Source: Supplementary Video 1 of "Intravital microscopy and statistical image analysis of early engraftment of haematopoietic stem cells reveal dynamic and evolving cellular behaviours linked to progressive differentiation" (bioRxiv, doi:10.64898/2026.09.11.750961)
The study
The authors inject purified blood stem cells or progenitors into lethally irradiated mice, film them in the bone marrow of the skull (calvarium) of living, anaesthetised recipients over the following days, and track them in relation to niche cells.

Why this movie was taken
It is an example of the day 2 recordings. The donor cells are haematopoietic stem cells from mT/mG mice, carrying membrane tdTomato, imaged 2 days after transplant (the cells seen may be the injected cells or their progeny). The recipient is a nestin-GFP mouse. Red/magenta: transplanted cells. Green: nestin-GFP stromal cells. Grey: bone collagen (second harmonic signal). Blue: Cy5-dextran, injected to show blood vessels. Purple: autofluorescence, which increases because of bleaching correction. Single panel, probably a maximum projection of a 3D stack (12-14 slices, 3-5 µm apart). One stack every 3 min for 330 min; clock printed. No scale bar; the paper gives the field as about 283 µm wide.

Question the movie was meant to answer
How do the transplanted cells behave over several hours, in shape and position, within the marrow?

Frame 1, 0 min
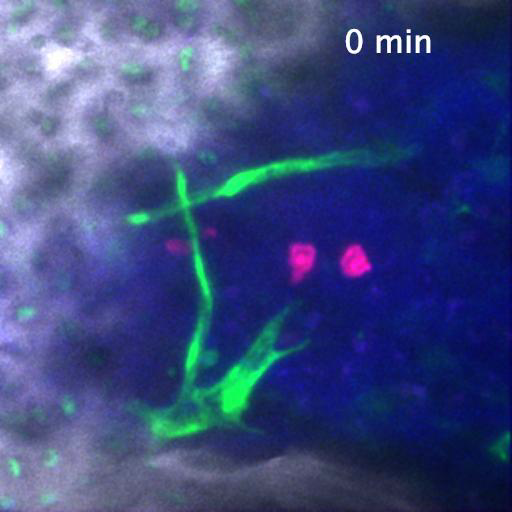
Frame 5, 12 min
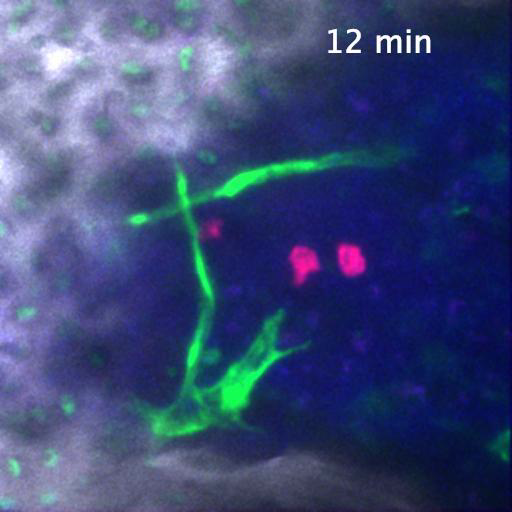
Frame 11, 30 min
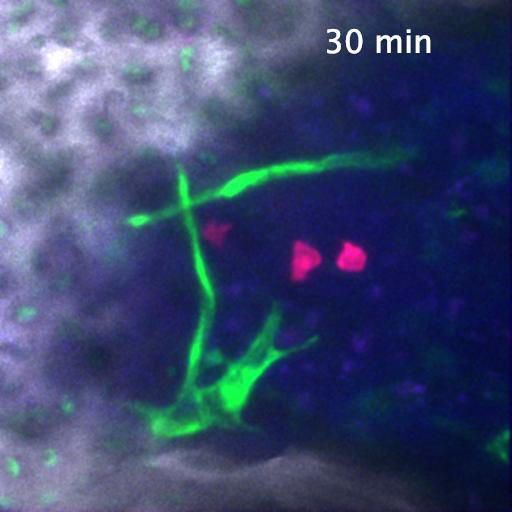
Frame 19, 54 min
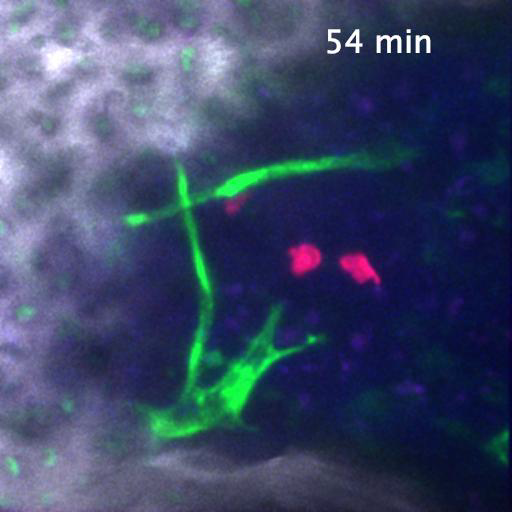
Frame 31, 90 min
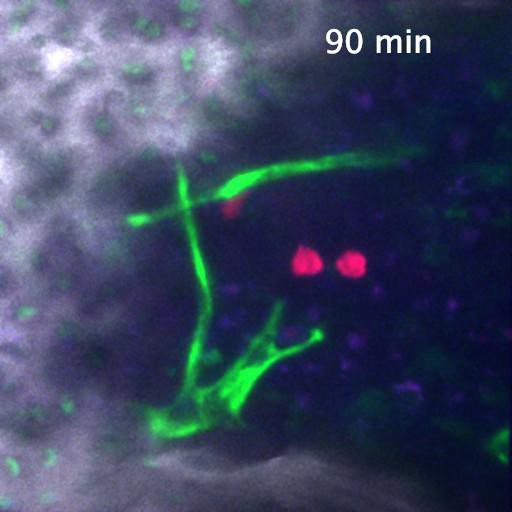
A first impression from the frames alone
Donor cell crosses the stromal process at nearly the same place about 200 min apart, each time as two separated signals. Seen: at 0 min two faint tdTomato signals about 20 µm apart flank the long process, and by 6-9 min only one remains. At 201-216 min the faint cell crosses back close to the same spot. At about 219-243 min two signals again flank the process, up to about 27 µm apart, before one cell is left on the near side at 258 min. Inference: the cell may squeeze through a fixed narrow opening, such as a gap in matrix, a perivascular cleft or a sinusoid wall, with a thin, unresolved waist or a long leading arm. Alternatives are two different cells at different depths, or a shed fragment. Repeated use of one passage would mean that tissue structure, rather than random search, shapes where newly homed cells go.

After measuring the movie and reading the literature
Transplanted cell crosses a stromal fibre, then returns
One transplanted blood stem cell (or a descendant) passed a thin stromal process in the bone marrow, came back across it over three hours later about one cell-width away, and soon returned by that second route, at times looking split in two; this is probably one flexible cell stretching, and there is no proof of a fixed doorway.

What could not be tested comes first. The movie is a projection, so depth, a hidden tether and true passage past the stromal process cannot be checked. No vessel wall or matrix is labelled, and everything below concerns 1 of 3 donor cells in one recording.

The cell overlaps and passes the process three times. At 0 min it looks like two spots 22 µm apart, but faint red joins them, by 3 min they are one body, and the paper's Figure 2A draws them as one dumbbell-shaped cell. From 207 to 219 min it goes back to the left, again as one long body. A small lobe then appears on the right. Over half an hour the left part fades as the right part grows, a continuous band spans the process at 255 min, and one cell remains on the right at 258 min.

"Nearly the same place" is about one cell-width. The first two crossings are 12 µm apart, and chance would place them that close 36-50% of the time on an assumed stretch of process. The last two agree to 0.6 µm, but they are two legs of one excursion.

The best reading is a single flexible cell that stretches and withdraws: nearly certain for the first crossing, about 70% for the later two-lobe phase. Two results went against it. Averaging nine frames revealed no clear bridge across the gap (1.2 against 0.66-1.36 in controls; the strongest path, 1.75 against at most 1.0, is only a hint). And total brightness was not conserved, changing about threefold through the episode, so part of the apparent trade between lobes may be change in depth. A second cell passing beneath remains possible.

A fixed doorway is not supported. The dextran image shows no vessel outline at the site, a weak negative. None of the three other movies shows a re-crossing, although Video 4 cannot test it and Video 2 was measurable in 19 of 35 frames. A two-lobed object also occurs in Video 3 with no labelled process nearby.

The paper already contains the core of this: Figure 2A's track crosses the process along two separate lines, while the text calls the cell migratory without discussing the return. Figures 3 and 4 and Supplementary Figures 2-4 plot no crossing sites. Reused crossing sites are established for lymphocytes in lymph nodes (PMC9715433). What remains new is one undiscussed example in marrow. Z-slices from frames 74-86 would decide between a tether and a second cell.

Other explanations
For the two-lobe phase the likelihoods sum to 100% with the 70% above.
Two cells at different depths: about 22%. FOR: no bridge, brightness not conserved, no z data, and the paper reports cells appearing from depth. AGAINST: one cell before and after, anticorrelated lobes, a joining band at 255 min.
Shed fragment rejoined: about 5%. FOR: it appears behind the departing cell. AGAINST: it grows from 332 to 7686 units.
Display or compression artefact: about 3%. Red is visible over green in frames 2 and 71-73.
Separate question, a fixed narrow opening (may coexist with one cell): about 8%. FOR: crossings 2 and 3 coincide. AGAINST: crossings 1 and 2 are a cell-width apart, as chance often gives; 2 and 3 are one excursion; the early Cy5-dextran image shows no vessel outline here, a weak negative because the signal is diffuse and bone bleeds through.

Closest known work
Nearest: PMC9715433 (opened): in lymph-node high endothelial venules, T and B cells repeatedly cross endothelium and reticular cells at shared hot spots, counted in 10-14 mice with labelled walls. Same idea of reused crossing sites; differs in tissue, cell type, many cells, and a demonstrated barrier.
PMC12307229 (opened): leukocytes follow the path of least resistance and push tight spaces open. Same kind of deformation; differs in system.
PMC4649139 (opened): transplanted human and mouse stem and progenitor cells in the calvarium, elongated when motile, rounded when arrested. Same setting; no crossing sites in the passages read.
PMC9346000 (abstract only): neonatal stem cell migration in marrow.
What is left as new: one example in marrow of a donor cell's out-and-back excursion past a stromal process, already drawn but not discussed in Figure 2A.

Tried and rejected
Drift as cause of the re-crossing: rejected. Spatial-median background merged bone texture with the cell; replaced by a temporal background. Largest-object tracking picked up autofluorescent spots (e.g. frames 40, 43), so its range is not used. Averaging nine frames to reveal a tether: negative to marginal. Signal conservation across the whole episode: failed. Vessel outline in early dextran signal: none seen, weak negative. Automatic search for crossings in Video 2 worked in 19 of 35 frames only.

